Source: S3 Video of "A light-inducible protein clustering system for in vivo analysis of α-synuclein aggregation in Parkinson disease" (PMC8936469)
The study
The authors fuse human α-synuclein to CRY2olig, a plant photoreceptor mutant that can cluster under blue light, and to the red fluorescent protein mCherry. They call the system LIPA (light-inducible protein aggregation) and test it in cultured cells and in mouse brain.

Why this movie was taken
It is one of three matching live recordings, one per construct (LIPA-α-syn, LIPA-Empty, LIPA-α-synΔNAC). Here HEK-293T cells transiently express LIPA-α-synΔNAC, a control in which α-synuclein lacks the NAC region (residues 71-82). The single greyscale channel should be mCherry, marking where the fusion protein is. Live confocal imaging; the caption gives 488 nm stimulation (15.5 µW/mm2) every 30 s, each followed by 5 s acquisition at 555 nm, while the methods say a frame every 2 min. The printed clock runs from 0:00:00 to 0:41:34, read as h:mm:ss. Scale bar 10 µm. The frames carry no construct label; identification rests on file order and caption.

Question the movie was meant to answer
Does the distribution of the fusion protein within the cells change during repeated blue-light stimulation, and if so, when and where?

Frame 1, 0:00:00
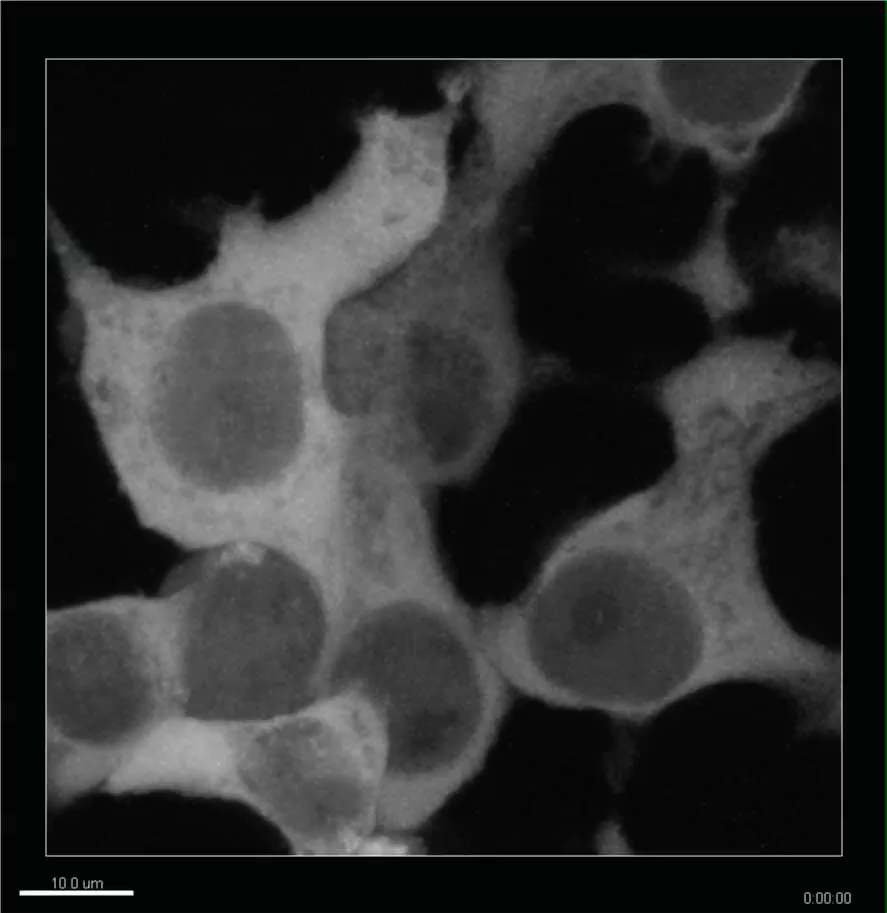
These HEK-293T cells carry a fusion of three working parts: CRY2olig, whose flavin absorbs blue light and drives reversible self-association; mCherry, which reports where the fusion is; and α-synuclein lacking residues 71-82, the core of the NAC segment that in other work is needed for stacking into β-sheet fibrils. Light at 488 nm should activate CRY2olig, whereas the 555 nm readout should hardly do so. Because CRY2olig can oligomerise by itself, the test is whether light still gathers the protein into clusters when α-synuclein's main aggregation segment is damaged.

At the start the fusion is mostly dispersed. mCherry fills the cytoplasm smoothly out to the cell extensions, without the scattered puncta that clusters would make. Nuclei contain less of it, probably because a fusion of roughly 100 kDa crosses nuclear pores slowly, and one nucleus shows a still darker round area, likely a nucleolus. Small dark gaps in the cytoplasm are probably vesicles or other organelles that exclude the protein. Cells differ widely in expression, as expected after transient transfection, so any concentration-dependent clustering could differ between them. A bright patch capping one nucleus and another at the lower edge are already present, and should not later be counted as light-induced.

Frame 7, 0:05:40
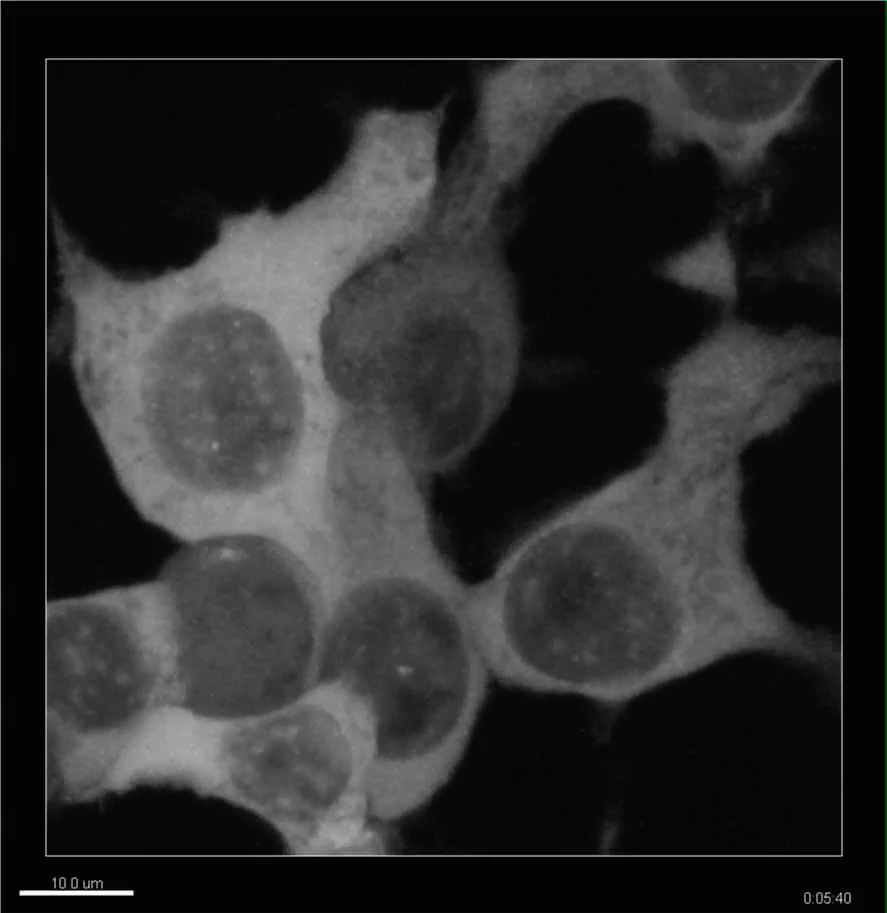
The first blue-light stimulus drives the fusion into clusters, but only inside nuclei. By 0:01:53, mCherry has gathered into small foci and softer patches in at least five nuclei that were smooth at the start. The soft pattern then changes little to 0:05:40 and the brightest foci hold their places, suggesting assembly within the first cycle and then slow-moving clusters.

CRY2olig self-association probably drives this without help from the core NAC segment: in the matching recording of the construct that lacks α-synuclein, similar nuclear patches also appear after the first stimulus. In HeLa cells, CRY2olig gathers at sites that overlap nuclear speckles, compartments rich in splicing factors (PMC5482817), so the soft patches here are probably speckles that offer a scaffold; the few sharper foci may be something else. The cytoplasm stays smooth despite holding about twice the fusion, so concentration alone does not explain the location, though clusters too small to resolve could form there. The nucleus with the pre-existing cap remains largely smooth despite similar brightness to some responders.

Focus drift may alter some nuclear texture, but near-simultaneous, lasting foci across several cells favour a light response, though this field has no unstimulated control.

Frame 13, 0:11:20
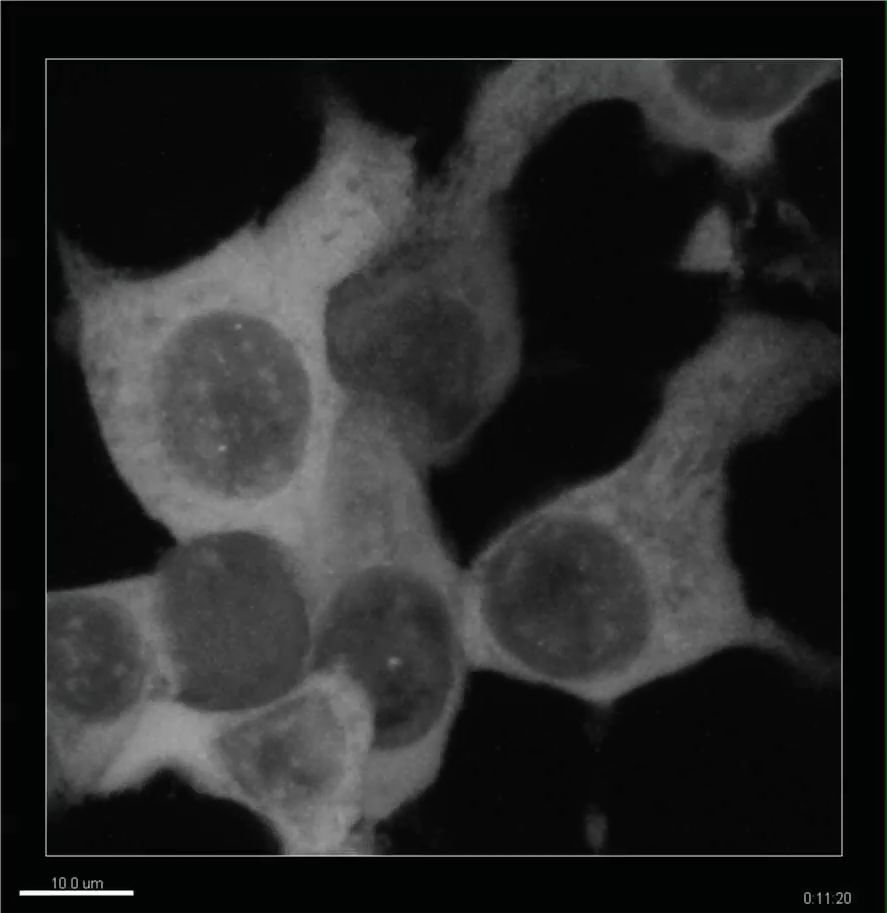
The nuclear pattern has settled: further blue-light pulses maintain it and do not spread clustering to the cytoplasm. In the large bright cell, the two sharpest nuclear foci persist through 0:11:20, about 11 µm apart, and the lower one keeps its brightness. The focus in the nucleus below it still gains a little, standing about 15% higher above its surroundings than at 0:05:40, so individual foci may still recruit fusion after the overall pattern is set. Each focus travels with its nucleus as the cells shift, so the clusters are probably held by nuclear structures rather than drifting freely. Nuclear speckles, the likely site of the softer patches, bind chromatin firmly in biochemical tests (PMC8890396).

CRY2olig clusters come apart once light is withdrawn in other work (PMC5482817), so the repeated pulses probably keep them assembled. The steady number of patches then probably reflects a limited set of docking sites, or a balance between joining and leaving.

The bright cap on the largely smooth nucleus fades by 0:07:33. It may have dispersed or left the focal plane, since cells are moving. The cells still reshape their edges, showing no obvious acute damage from the light.

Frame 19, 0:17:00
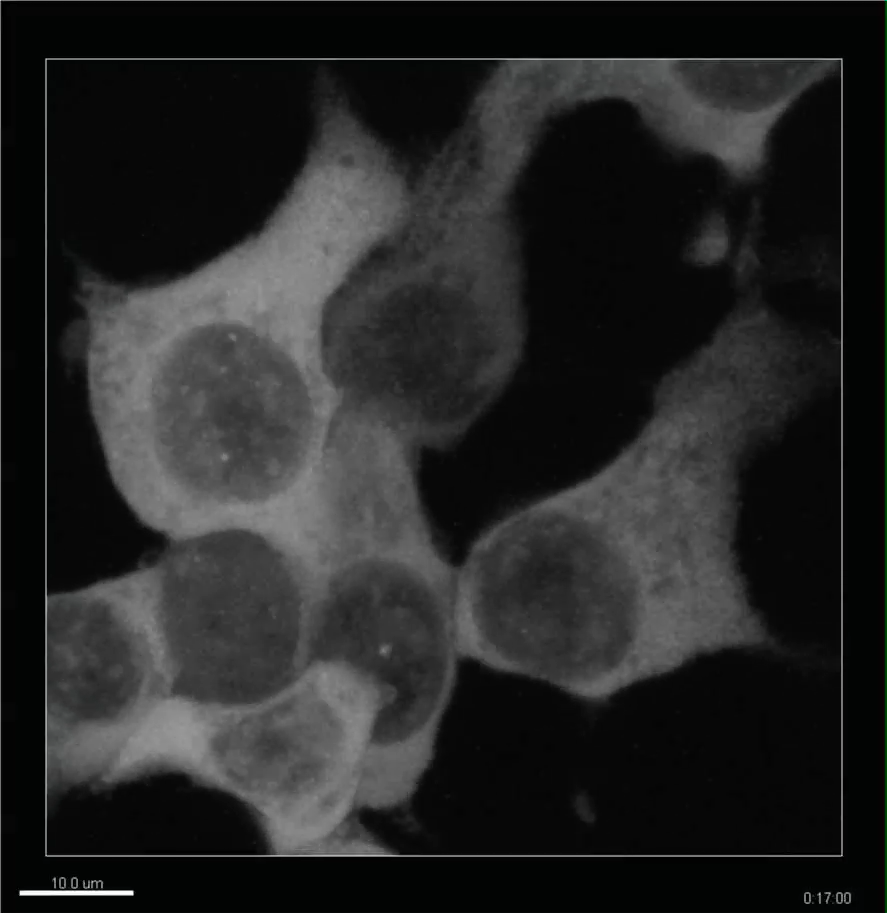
The clusters remain nuclear and persistent, and they stand out more as their surroundings dim. The large bright cell keeps its two sharp foci near opposite ends of its nucleus through 0:17:00, and their separation stays near 11 µm while the cells shift, supporting the idea that nuclear structure restrains them. The focus in the nucleus below reaches about 60 grey levels above its surroundings, against 55 at 0:11:20 and 42 when it first appeared, though the nucleoplasm around it dims. Modest recruitment is the likely reason, but a better-centred focal plane could add to it. Stable foci need not be fibrils: CRY2olig contacts renewed by light could hold them while individual molecules exchange, which this recording cannot measure.

The softer patches also keep their contrast and places. In the right-hand nucleus the same patches surround the nucleolus and the same small focus persists, though fainter at 0:17:00, so the slight overall loss of mCherry is probably bleaching rather than dispersal of the assemblies. The cytoplasm still forms no puncta, so continued stimulation has not overcome whatever limits clustering there.

Meanwhile, the large cell's pointed left corner pulls in and the right-hand cell's upper arm dims and narrows, probably ordinary cytoskeletal remodelling.

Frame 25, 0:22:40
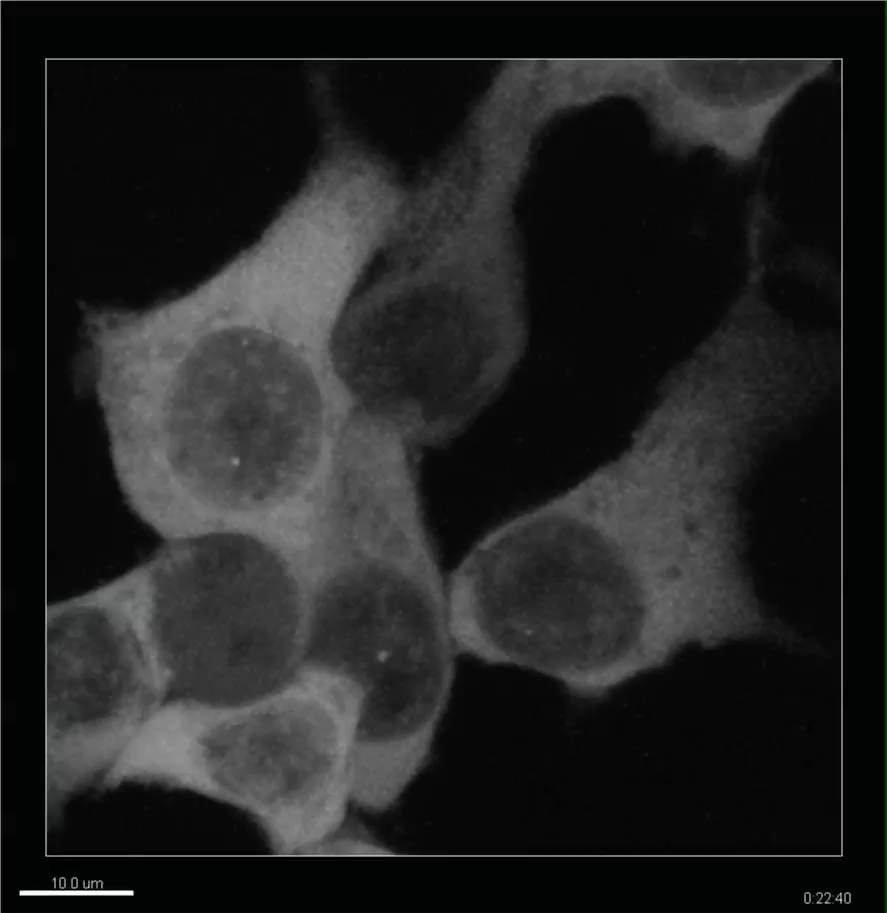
The clusters stay nuclear, and another three blue-light cycles produce no new large focus, fusion or cytoplasmic puncta. As the large bright cell's nucleus shifts, both of its main foci persist about 10.5 µm apart, strengthening the case that nuclear structure restrains them. The lower focus stays sharp, slightly brighter against a dimmer nucleoplasm; the upper one is a little fainter at 0:22:40 than at 0:20:47, but within its usual fluctuation. The nucleus below also keeps its single focus, which dips in brightness at 0:22:40, probably from a small change of focus.

In the right-hand cell, the small nuclear focus that had been faint at 0:17:00 is clear again, beside patches that have kept their places. The cytoplasm remains diffuse, and the two dark gaps now visible in this cell are probably vesicles that exclude the fusion, not aggregates.

The large cell's upper arm shortens and narrows, while a slit opens between it and its dim neighbour. Cortical contraction and changing adhesion probably drive this, with no clear link to clustering.

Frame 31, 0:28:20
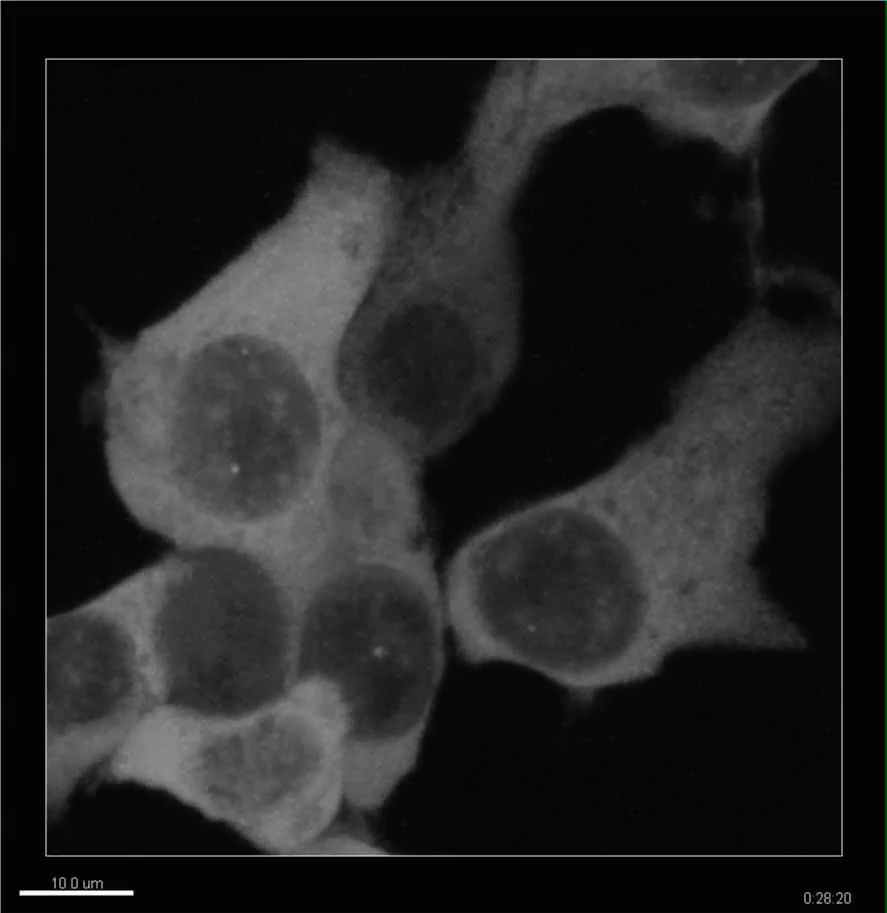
The blue-light response remains in its nuclear sites: three more cycles add no obvious large cluster, and the cytoplasm of even the brightest cells stays free of puncta. In the large bright cell, both foci stay about 10.5 µm apart, and the lower one keeps its brightness while the nucleoplasm around it continues to dim. Simple uniform bleaching would dim both alike, so this focus is probably gaining fusion or lying better in focus. The nucleus below keeps its focus, now with fainter patches beside it, and the right-hand nucleus keeps the same small focus and patches. The dim neighbour's nucleus looks smaller, suggesting that the optical section has shifted there.

The cells continue to remodel. The large cell loses the fine extension from its upper arm and draws in its left corner, leaving a thin strand that is probably a retraction fibre still stuck to the substrate. The slit beside its dim neighbour closes, while the right-hand cell spreads a broader sheet along the thin process already present at its lower corner, and a narrow gap opens where it touched the cell to its left. Such varied movements suggest local adhesion and actin turnover rather than general light-induced collapse.

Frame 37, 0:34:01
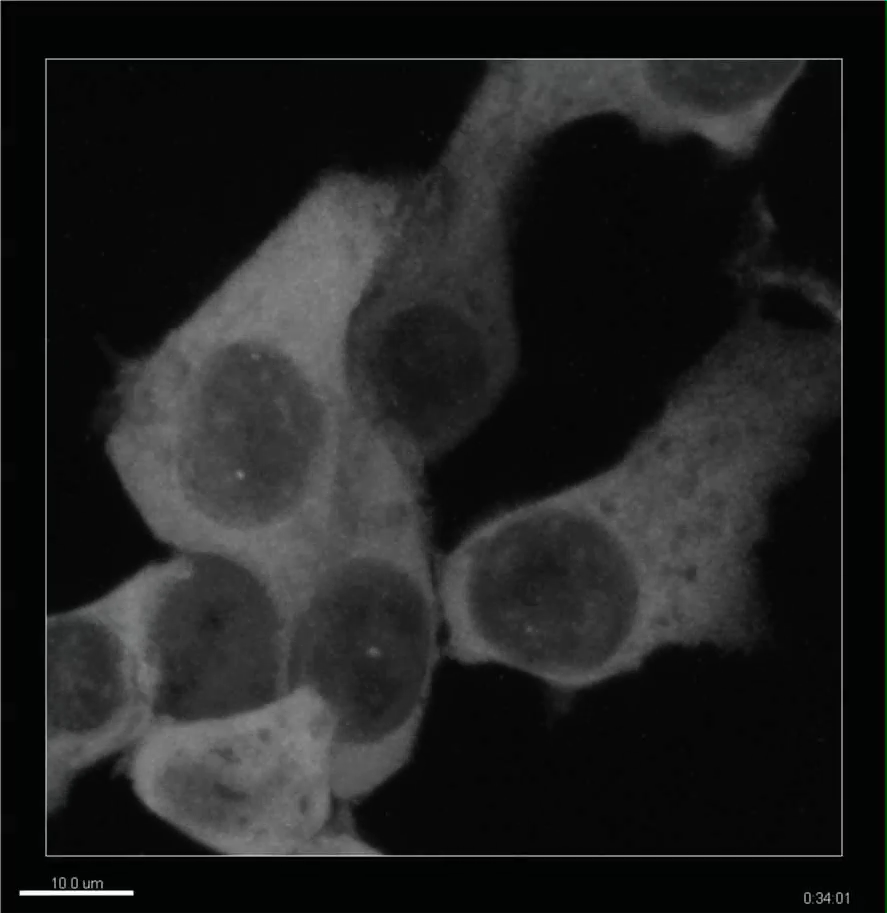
The light-induced clusters stay in their nuclear sites through three more cycles. In the large bright cell, the lower focus stays sharp and the fainter upper one remains about 10.5 µm away, while the nucleus below and the right-hand nucleus each keep their single focus. The soft patches fade by about a third in the large nucleus but not in the right-hand one. A field-wide loss of CRY2olig contacts should weaken both, so the large nucleus has more likely tilted or moved through the section, although local dispersal is possible.

The cytoplasm still makes no bright puncta. Instead, dark gaps become more numerous in the right-hand cell and appear in the bright bottom cell by 0:32:07. These are probably organelles or vacuoles that exclude the fusion. Moderate light stress could cause vacuolation, but over the same step the bottom cell pulls in its pointed ends and rounds up, and its nuclear profile shifts and blurs, so a new section through a contracting cell is as likely.

The right-hand cell withdraws the sheet at its lower corner by about 4 µm, mainly after 0:30:14, consistent with a protrusion that failed to hold its adhesion.

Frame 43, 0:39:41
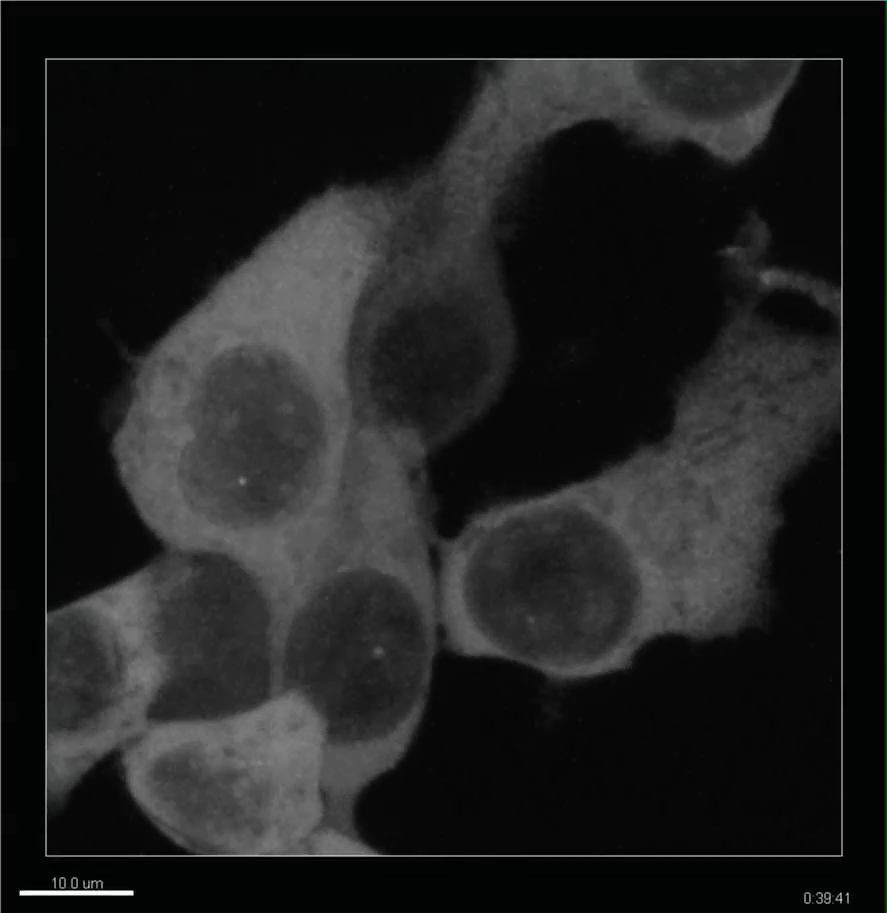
Three more blue-light cycles leave the clusters in place: the large bright cell keeps its sharp lower focus, the nucleus below and the right-hand nucleus keep their single ones, and none visibly grows. The large cell's upper focus is still visible at 0:35:54, almost lost at 0:37:47 and can no longer be made out at 0:39:41. Its nuclear outline also changes, gaining a notch on the left side, so the focus has probably left the optical section as the nucleus tilted or deformed, though real dissolution cannot be excluded.

The cytoplasm still forms no obvious clusters. The dark gaps in the bottom and right-hand cells become fewer or fainter by 0:39:41, which weakens the idea of progressive light-induced vacuolation and favours organelles moving through the section.

The right-hand cell draws in the upper edge of its arm, leaving a step, while the large cell's retraction fibre persists, consistent with continuing local adhesion turnover.

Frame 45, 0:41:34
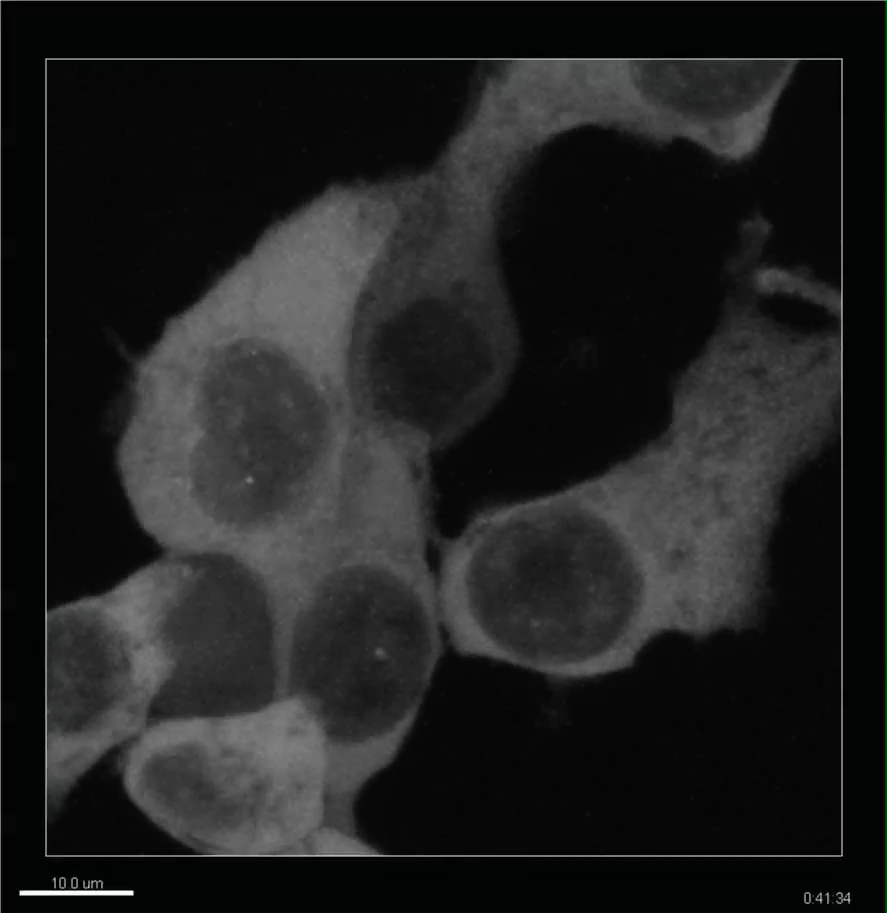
The last blue-light cycle leaves the response unchanged: the fusion stays clustered in nuclei and diffuse in the cytoplasm. In the large bright cell, a faint point reappears near the top of the nucleus, about 11 µm from the persistent lower focus. It is probably the upper focus returning to the optical section, making real dissolution at 0:39:41 less likely. Meanwhile the notch in this nucleus sharpens, so the nucleus is probably bending or turning under cytoskeletal forces and carrying its clusters with it. The nucleus below and the right-hand nucleus keep their foci.

Across the recording, light appears to trigger rapid nuclear assembly at a fixed set of sites that last for about 40 minutes. The large cell's lower focus keeps its brightness while the surrounding nucleoplasm loses about a third, so it probably keeps recruiting fusion even though it does not visibly enlarge. CRY2olig self-association probably suffices for the nuclear response, since the matching recording without α-synuclein shows it too. Full-length α-synuclein behaves differently in its recording, with large cytoplasmic clusters from the first cycle, as expected if the NAC segment promotes them.

The large cell's outer edge moves by less than 1 µm and its retraction fibre persists, so its remodelling has slowed in this last step.

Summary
CRY2olig should self-associate when its flavin absorbs blue light, pulling the attached mCherry and NAC-deleted α-synuclein into clusters. At 0:00:00 the fusion is smooth in the cytoplasm and about half as concentrated in nuclei, apart from two bright patches already present. By 0:01:53, small foci and softer patches appear in at least five nuclei. Their pattern then holds to 0:41:34, and the cytoplasm forms no visible puncta. The soft patches are probably nuclear speckles, where CRY2olig gathers in HeLa cells (PMC5482817). Single foci behave differently: the one in the nucleus below the large bright cell gains nearly half its initial brightness by 0:15:07 and later falls back, while the large cell's lower focus stays constant as the nucleoplasm around it dims by a third, so foci probably go on recruiting fusion. The large cell's upper focus is visible until 0:35:54, lost at 0:39:41 and back at 0:41:34, so it probably left the section. Nuclear mCherry falls somewhat faster than cytoplasmic, from bleaching, focus or net loss. Meanwhile cells retract arms, round up and reshape without general collapse, suggesting adhesion and cytoskeletal turnover.

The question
Yes, but only slightly: the fusion redistributes into small nuclear foci and patches between 0:00:00 and 0:01:53, and these persist at 0:11:20, 0:22:40, 0:34:01 and 0:41:34. Cytoplasmic fusion stays diffuse at this resolution. The movie answers when and where fairly clearly, but only partly shows that light is the cause: it has one pre-response frame and no unstimulated field. The caption and methods disagree on timing, so one to four pulses may precede the first foci. The matching recordings help. Full-length α-synuclein forms many large cytoplasmic clusters from the first cycle, so losing the core NAC segment probably removes these. CRY2olig without α-synuclein gives the same early nuclear patches, and its brightest cell makes cytoplasmic puncta after about 20 minutes; their absence here could also reflect expression level. The same group reports no aggregates with this construct in HeLa and N2A cells (PMC10638290), so these faint nuclear assemblies are probably not the aggregates they scored. Each construct has one field, and this one's identity rests on file order.

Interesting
1. Clusters form only in nuclei, although the cytoplasm holds about twice the fusion. Nuclear speckles probably scaffold CRY2olig; the sharper foci may be other bodies, and cytoplasmic clusters may be too small to resolve. The location is fairly certain, the cause is moderately so. Co-labelling SC35 and adding nuclear-export or import signals would test it.

2. The large bright cell's two main foci stay about 10–11 µm apart as its nucleus moves, and a notch appears at 0:39:41 and remains at 0:41:34. Chromatin or speckles probably tether the foci while cytoskeletal forces deform the nucleus; confidence is moderate, since one section can mislead. Three-dimensional tracking with chromatin and lamin markers, plus actin or microtubule inhibitors, would test this. Photobleaching single foci would show whether molecules exchange, and so whether steady foci in a dimming nucleus are truly recruiting.

3. One large nucleus, initially capped by a bright patch, stays mostly smooth despite brightness similar to responders. It may lack seeding sites in this section or differ in cell-cycle state; confidence is low. Scoring many nuclei in three dimensions against mCherry level and a cell-cycle reporter would test this.

